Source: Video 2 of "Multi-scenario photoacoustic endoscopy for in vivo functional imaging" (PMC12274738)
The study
The authors build a capsule-sized photoacoustic endoscope, in which laser pulses make haemoglobin emit ultrasound, so blood vessels are imaged without a dye. They test it in the rat rectum, rabbit cervix and human mouth.

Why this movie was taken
It is part of following cervicitis (inflammation of the cervix) in living, anaesthetised New Zealand White rabbits. Inflammation was induced by applying 0.1 ml of saturated phenol solution to the cervix. A front-view probe was inserted through the vagina and moved by hand over the cervix, so the field can shift during a recording. Four panels, labelled: normal (top left), four hours (top right), one day (bottom left) and fourteen days (bottom right) post-inflammation. They are separate recordings played together; it is not stated that they show the same spot. Colour, from black through red and yellow to white, is relative total haemoglobin concentration (C_HbT, 0 to 1). The system images about 6 volumes per second over a circle about 2 mm wide. The clock in each panel runs from 0 to 50.83 s. Scale bars 0.25 mm.

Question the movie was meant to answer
What do the blood vessels of the cervix look like, and how does the picture behave over time, before and at different times after phenol treatment?

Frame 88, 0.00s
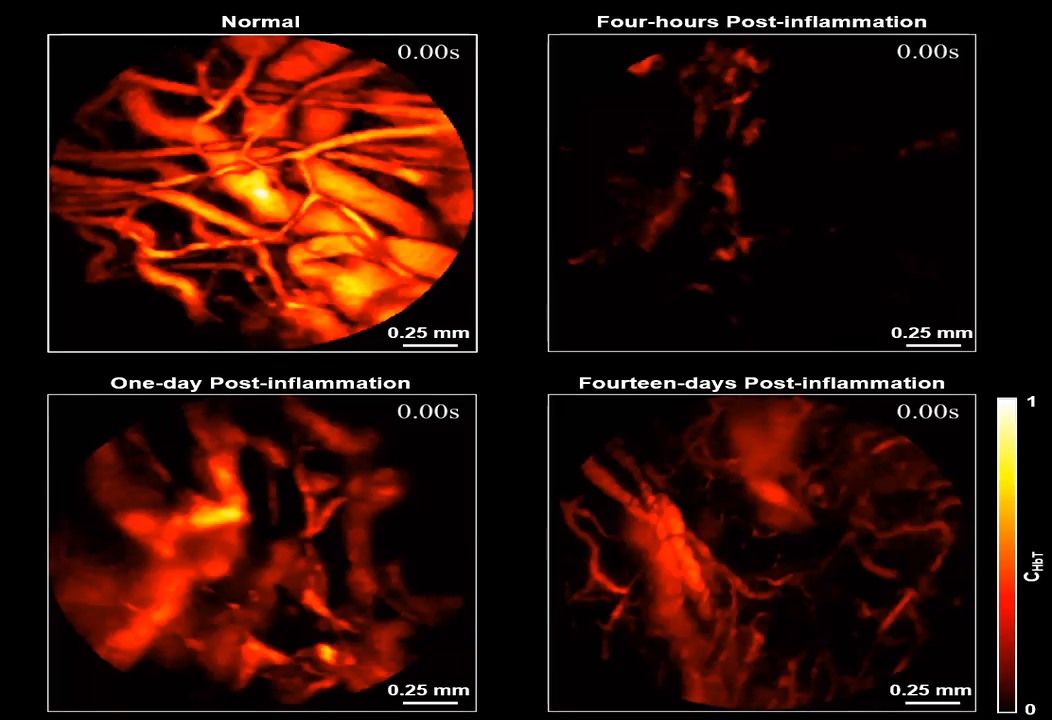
The cervical mucosa is fed by branching arterioles and drained by wider venules and veins in the connective tissue beneath an epithelium that has no vessels of its own. Red cells supply the contrast here, so the signal reports where haemoglobin is, not how fast it flows or how much oxygen it carries. Phenol denatures protein and kills surface tissue. The experiment asks how the vascular bed responds to that injury and how far it recovers.

The untreated cervix is well filled with blood: slender vessels, roughly 60–80 µm across, branch and join over broad trunks, probably deeper veins. At four hours this view holds only dim, disconnected fragments. Constriction, clotting or vessel destruction could have emptied it, but swollen, coagulated tissue blocking light or sound, or poor probe contact, could also hide blood that is still there. At one day, wide, blurred trunks carry blood but few fine branches are visible, which would fit dilated or congested vessels, perhaps with leaked red cells. At fourteen days, fine, winding branches surround a thick vascular bundle, suggesting partial repair, though C_HbT averages only about a quarter of the untreated value in this view. Because the sites may differ, these are comparisons of state, not one vessel's history.

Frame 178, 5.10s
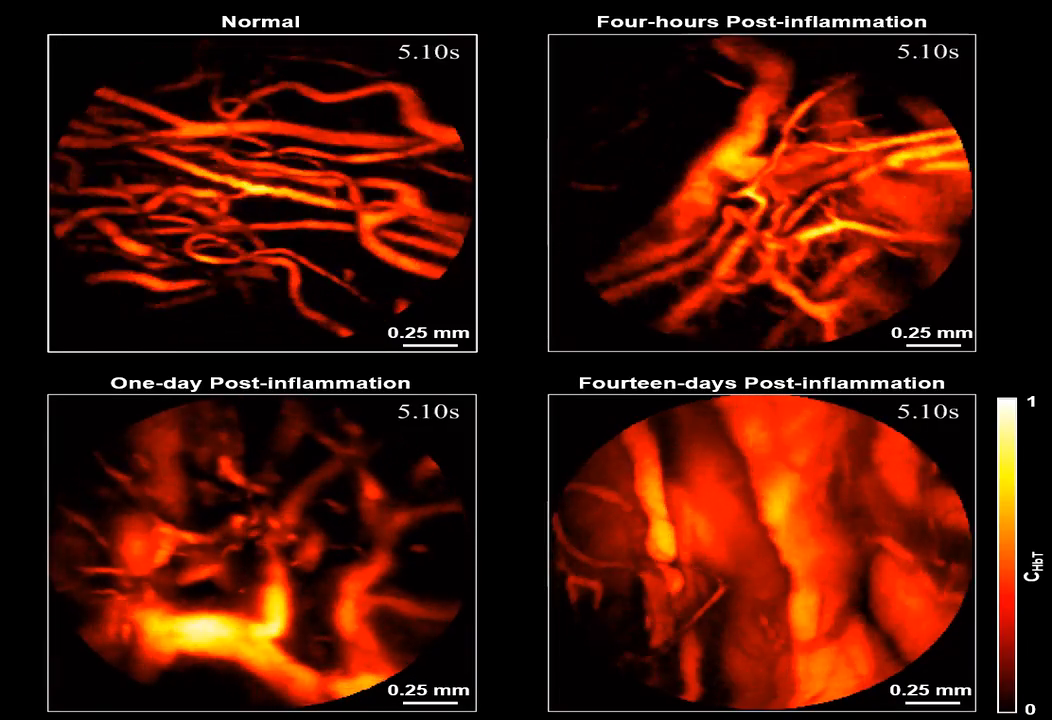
The cervix four hours after phenol still holds a dense, blood-filled bed: the dim fragments of the first view give way within about 1.4 s to diffuse pools and branches, and by 5.10 s to a tangle of fine vessels beside a broad trunk. Its average C_HbT is then about 0.16, above the 0.11 of the untreated view at the same moment. Vessels cannot regrow that fast, so the probe has probably reached better contact or less damaged mucosa. Neither the near-empty four-hour view nor the low fourteen-day C_HbT at the start was general, because both depended on the site viewed.

At fourteen days, a broad trunk brightens within about a second while the slender forked vessels beside it stay recognisable. A compressed vein refilling as probe pressure eases could do this, as could better light delivery to deeper tissue. The view then moves to other wide vessels.

The untreated mucosa now shows long, slender, winding vessels with fewer deep trunks beneath. The one-day tissue holds nearly still after its early shift, keeping a blood-rich trunk about 0.25 mm wide and few fine branches, which fits venous congestion there without proving it.

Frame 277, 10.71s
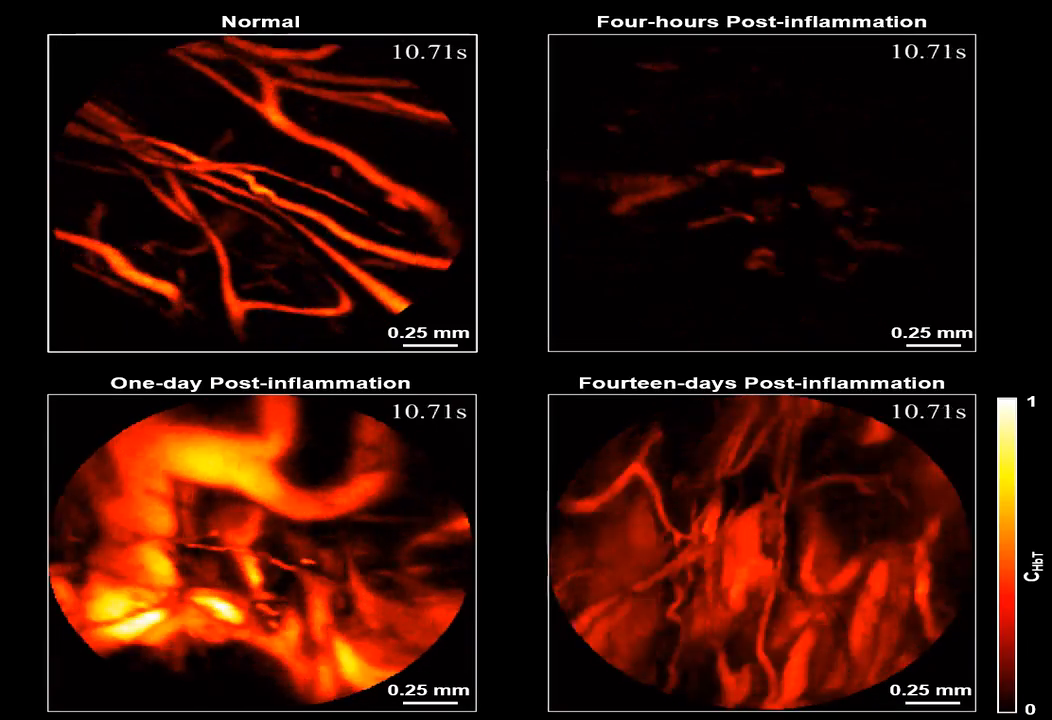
One day after phenol, the cervix has a connected set of wide, blood-filled vessels. The trunk from my last note keeps its forked, U-shaped course as it crosses the field, so the probe is sliding over it, and its neighbours then come into view, also broad and high in C_HbT. Their width and joining pattern suggest congested collecting veins. A slender, straight vessel runs beside them, so I overstated the lack of fine branches.

At four hours, the well-filled view is lost in steps: average C_HbT falls from about 0.17 near 5.4 s to 0.04 by 9.86 s as other, still branching vessels come into view, and then vessels of every calibre fade to fragments between 10.2 and 10.71 s. Loss of wide and fine vessels together within half a second is too fast for vasospasm or clotting, so lost contact, probe pressure or a move to coagulated mucosa is likelier.

The untreated vessels stay slender and sharp. From 6.8 to 9.9 s the same coiled vessel stays in view while its fine neighbours drop out between about 7.5 and 8.2 s and return by 8.8 s, so detection of small superficial vessels depends on contact or pressure even in healthy tissue. A sparser region follows.

At fourteen days, broad, diffuse vessels alternate with fine, winding ones, so both coexist; repair remains plausible but unproven.

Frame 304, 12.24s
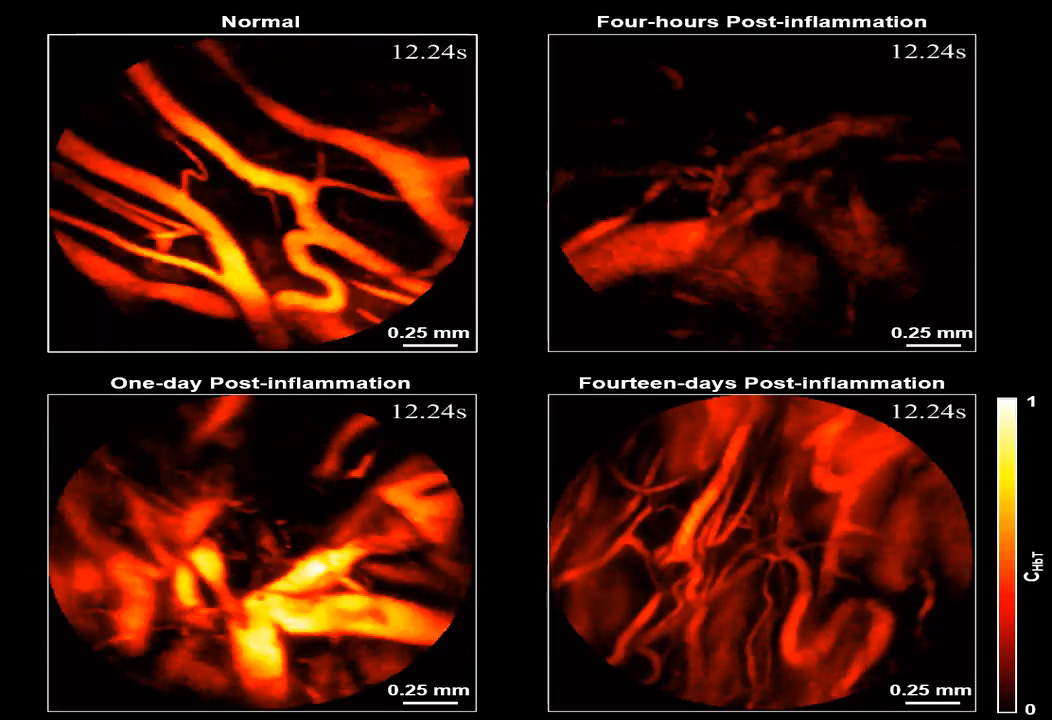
The untreated cervix also has wide, winding collecting vessels. As the probe slides along the bundle, thin vessels give way to forked trunks about 0.1 mm or more across, one bent into an S, with a thin, coiled branch joining another. Such slack probably lets vessels lengthen as the mucosa stretches. Winding alone therefore cannot mark inflammation or repair.

At four hours, vessels are back by 10.88 s, and a trunk nearly 0.25 mm wide with its branches stands out by 11.56 s; all dim together between 11.73 and 12.07 s, then partly return. Wide veins can hardly empty that fast without compression. In other tissue, pressing a photoacoustic probe onto vessels makes their signal fade (PMC6610233), which strengthens the case for changing contact or pressure.

At one day, the U-shaped vein leaves view, and another set of broad, joining trunks appears, with C_HbT near maximum. Congestion thus extends beyond one vein, if these are not simply larger vessels.

At fourteen days, fine vessels overlie diffuse, probably deeper ones. After an early shift, they keep their paths and calibre for about a second, showing no vasomotion.

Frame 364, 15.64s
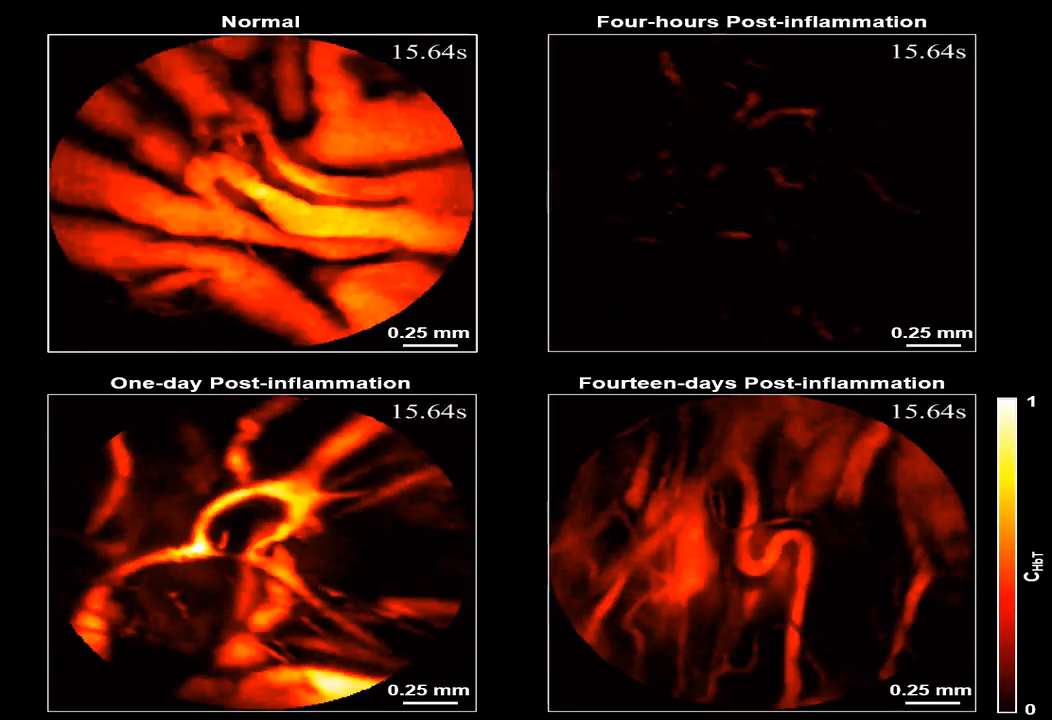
The untreated cervix shows that broad, blood-rich veins are part of its normal bed: coiled branches link trunks with high C_HbT by 13.94 s, and by 15.64 s trunks about 0.2–0.3 mm wide pack the field. They are at least as wide as the one-day trunks, so width and high C_HbT alone cannot establish congestion, and I leaned on them too heavily.

At four hours, a wide trunk is still visible at 14.11 s and only a diffuse patch at 14.28 s; by 14.62 s thin, broken branches remain, and they then dim. Probe pressure could empty low-pressure veins first, though lost deep signal or a new site would look similar.

At one day, a broad trunk near maximum C_HbT stays in view until 15.30 s before narrower vessels appear, apparently joined in a ring. If this is a true anastomosis rather than overlap, blood could bypass a blocked segment.

At fourteen days, the winding vessel seen at 12.24 s keeps its place while diffuse signal swells beneath it by 13.94 s. A straight, forked vessel then dominates the same site until 15.30 s, and from 15.47 s the winding vessel, now S-shaped, stands out again. Vessels at different depths are probably coming in and out of contact or compression; neither speed suits repair.

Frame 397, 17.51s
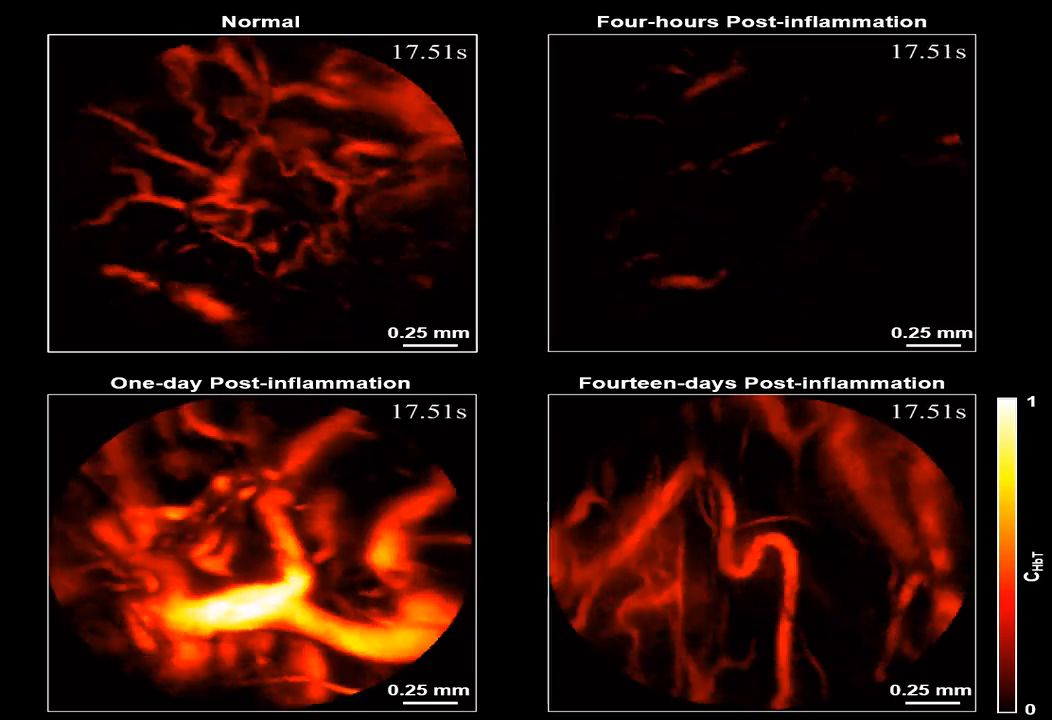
The untreated cervix places coiled microvessels directly beside its broad veins. The veins fill the view until 15.98 s, then give way from 16.32 s to fine, looping vessels at much lower C_HbT. Because the scene drifts as it changes, the probe has probably crossed a regional boundary rather than watched veins empty. Low C_HbT alone therefore cannot mark injury either.

At fourteen days, the S-shaped vessel, about 0.06 mm wide, keeps its calibre while its bends tighten, then begin to open at 17.51 s. This supports my idea that winding provides slack, though tilting tissue could look similar. The diffuse signal beside it fades by 16.66 s while the S-shaped vessel persists, so deeper blood, or its detection, changes separately.

At one day, the ring is replaced from 16.32 s by the forked, U-shaped vein seen between about 7 and 11 s: the same upright branches join the same near-maximum trunk. The probe has returned to that site, where after about nine seconds the trunk is still roughly 0.22 mm wide and its branch about 0.13 mm, so this filling is steady. At four hours, a T-shaped segment drifts across the otherwise dark tissue from about 16.3 to 17.5 s, with only its brightest piece still detectable at the end: some blood remains, but no connected network is visible.

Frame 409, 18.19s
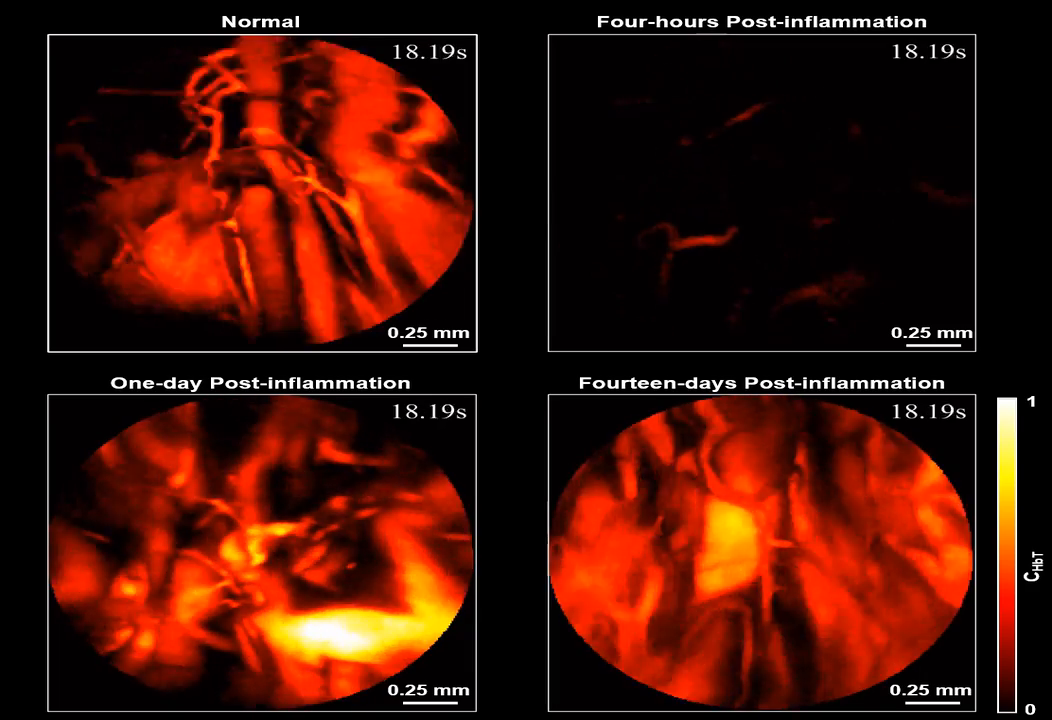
At fourteen days, the cervix has a large volume of blood beneath its fine vessels. The S-shaped vessel and its thin side branch stay in view until 17.68 s, its bends now more open; by 17.85 s diffuse signal fills the field around a sharp-edged patch about 0.2–0.3 mm wide and 0.4–0.6 mm long. That is too fast for growth, and probably reflects deep veins refilling as probe pressure eases, or better contact at a shifted site. By 18.02 s some narrow vessels look darker than the blood behind them, perhaps because they shade it from the laser. The patch may be a vein framed by such shadows.

The untreated microvessels keep branching until 18.02 s, then parallel trunks about 0.15 mm wide replace them by 18.19 s, with fine branches across them. Superficial and collecting vessels are thus layered in healthy mucosa.

At one day, the near-maximum trunk slides across the view without narrowing. At four hours, the segments drift together and the side branches of the T-shaped one become detectable again, so this is the same tissue; its surroundings stay dark, so regional blood loss or blocked signal fits better than complete loss of contact.

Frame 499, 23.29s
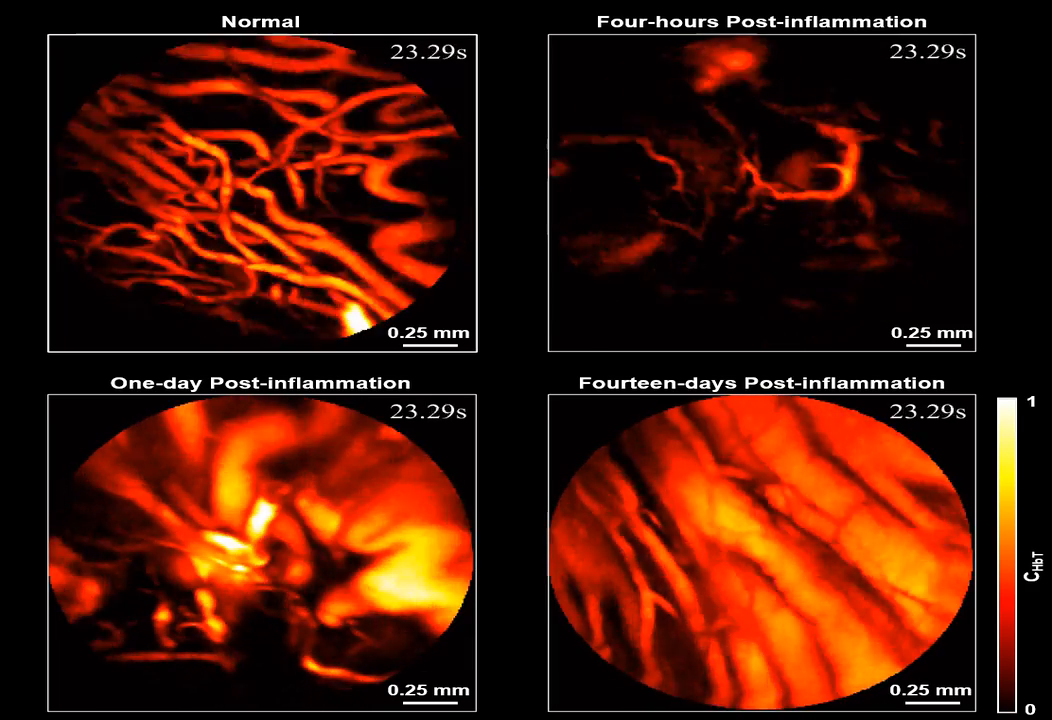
Four hours after phenol, the cervix still has a connected, branching tree of blood-filled vessels, so its fragments at 17.51–18.19 s described that site or contact, not the whole bed. Detectable blood nearly vanishes at 19.89 s; by 23.29 s a hooked vessel about 0.07 mm wide carries fine branches. Dark surroundings still allow patchy blood loss or blocked signal.

At fourteen days, the diffuse blood resolves into parallel trunks, about 0.25–0.3 mm wide, beneath fine branches. This layering resembles the untreated bed, consistent with recovery. Thin, dark branching lines across the trunks support shading by overlying vessels.

The untreated mucosa passes from joining veins at 19.89 s to a fine mesh. A near-maximum spot moves about 1 mm with its small neighbours between 22.44 and 23.29 s, so it belongs to the tissue, perhaps a vessel diving steeply and seen end-on.

At one day, wide, bent trunks converge on a near-maximum cluster after 20.74 s. Congestion is plausible, but normal venous junctions could look similar.

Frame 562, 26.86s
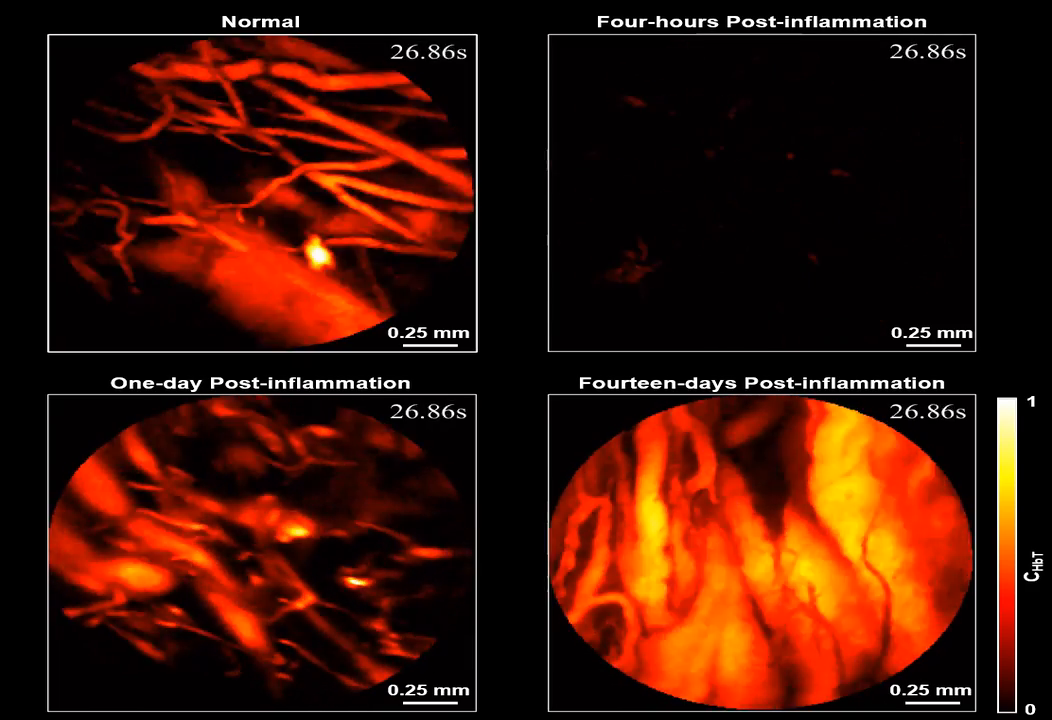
At fourteen days, the cervix keeps a large blood volume in broad veins beneath its fine vessels. By 25.16 s a trunk with short, curled side branches comes into view, probably venules draining into a vein; it slides across intact until 26.18 s. Trunks up to about 0.3 mm wide then fill the field, crossed by thin, dark, winding lines that again suggest shading. This could be a normal deep plexus or lasting dilation, so layering alone is weak evidence of recovery.

The untreated mucosa also shows a diffuse pool of haemoglobin by 26.86 s, probably a deep vein, though a small bleed is possible. From about 23.5 to 26.0 s the near-maximum spot stays within roughly 0.15 mm while vessels around it rearrange; by 26.86 s it has moved about 0.4 mm, still with its small neighbours. It therefore belongs to the tissue, but a diving vessel and trapped or adherent blood both remain possible.

At one day, broad trunks give way after 24.14 s to twisted fine vessels among patchy, shorter segments. At four hours, the tree breaks up by 24.48 s and nearly vanishes by 26.18 s, again too fast for vessel loss.

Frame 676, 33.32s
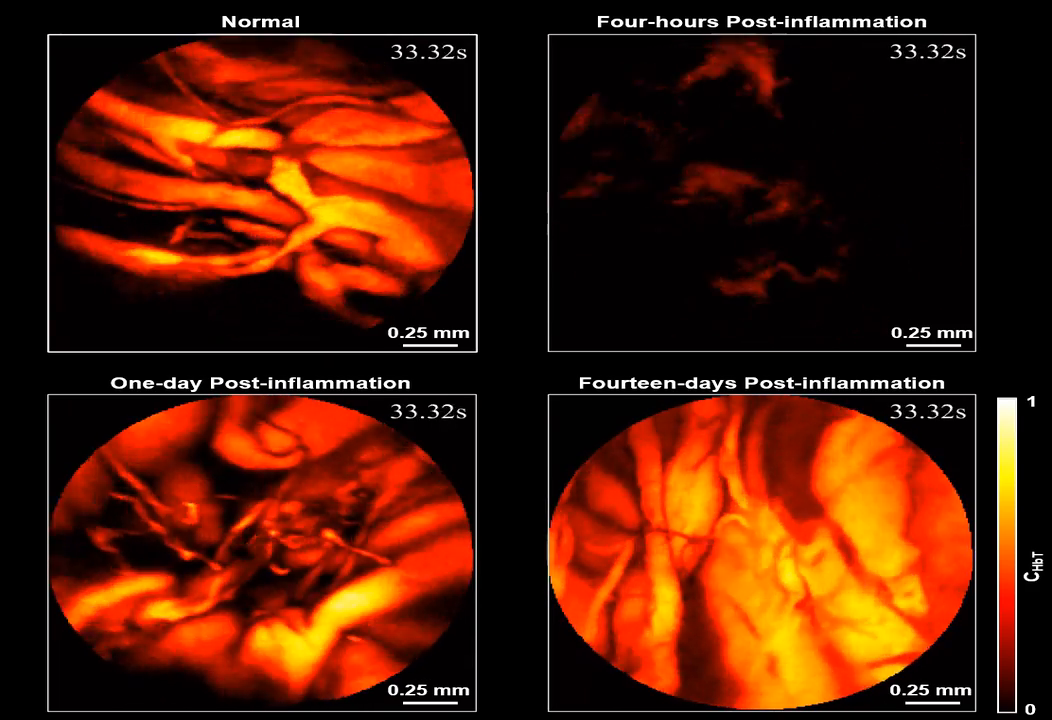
One day after phenol, the cervix carries blood at two levels. As the view recovers from near darkness at 30.77 s, a Y-shaped junction at maximum C_HbT stands out from 31.28 to 32.30 s; by 33.32 s broad veins, one about 0.2 mm wide, surround a knot of thin, twisted vessels. The wide veins suit congestion, but the untreated cervix looks similar, with trunks about 0.15–0.3 mm wide meeting at a junction by 32.30 s and keeping that pattern as they drift. The knot could be a remodelling or a normal capillary-venular tuft; nothing here shows growth.

The untreated diffuse pool shrinks by 29.07 s, and a straight-edged trunk at least 0.5 mm wide fills that region by 30.26 s, so a deep vein now seems likelier than the bleed I suggested.

At fourteen days, near-maximum deep signal at 27.88 s resolves into trunks with winding branches, which hold their arrangement from 32.30 s, consistent with easing pressure or changing contact.

At four hours, the strongest signal is a rounded spot, about 0.15–0.2 by 0.25 mm, that travels with a short, curled vessel from 27.88 to about 31 s. A branching tree beside it at 29.07 s breaks up. The spot could be a diving vein, trapped blood or a small bleed; the ragged patches at 33.32 s could be leaked blood or poorly resolved vessels.

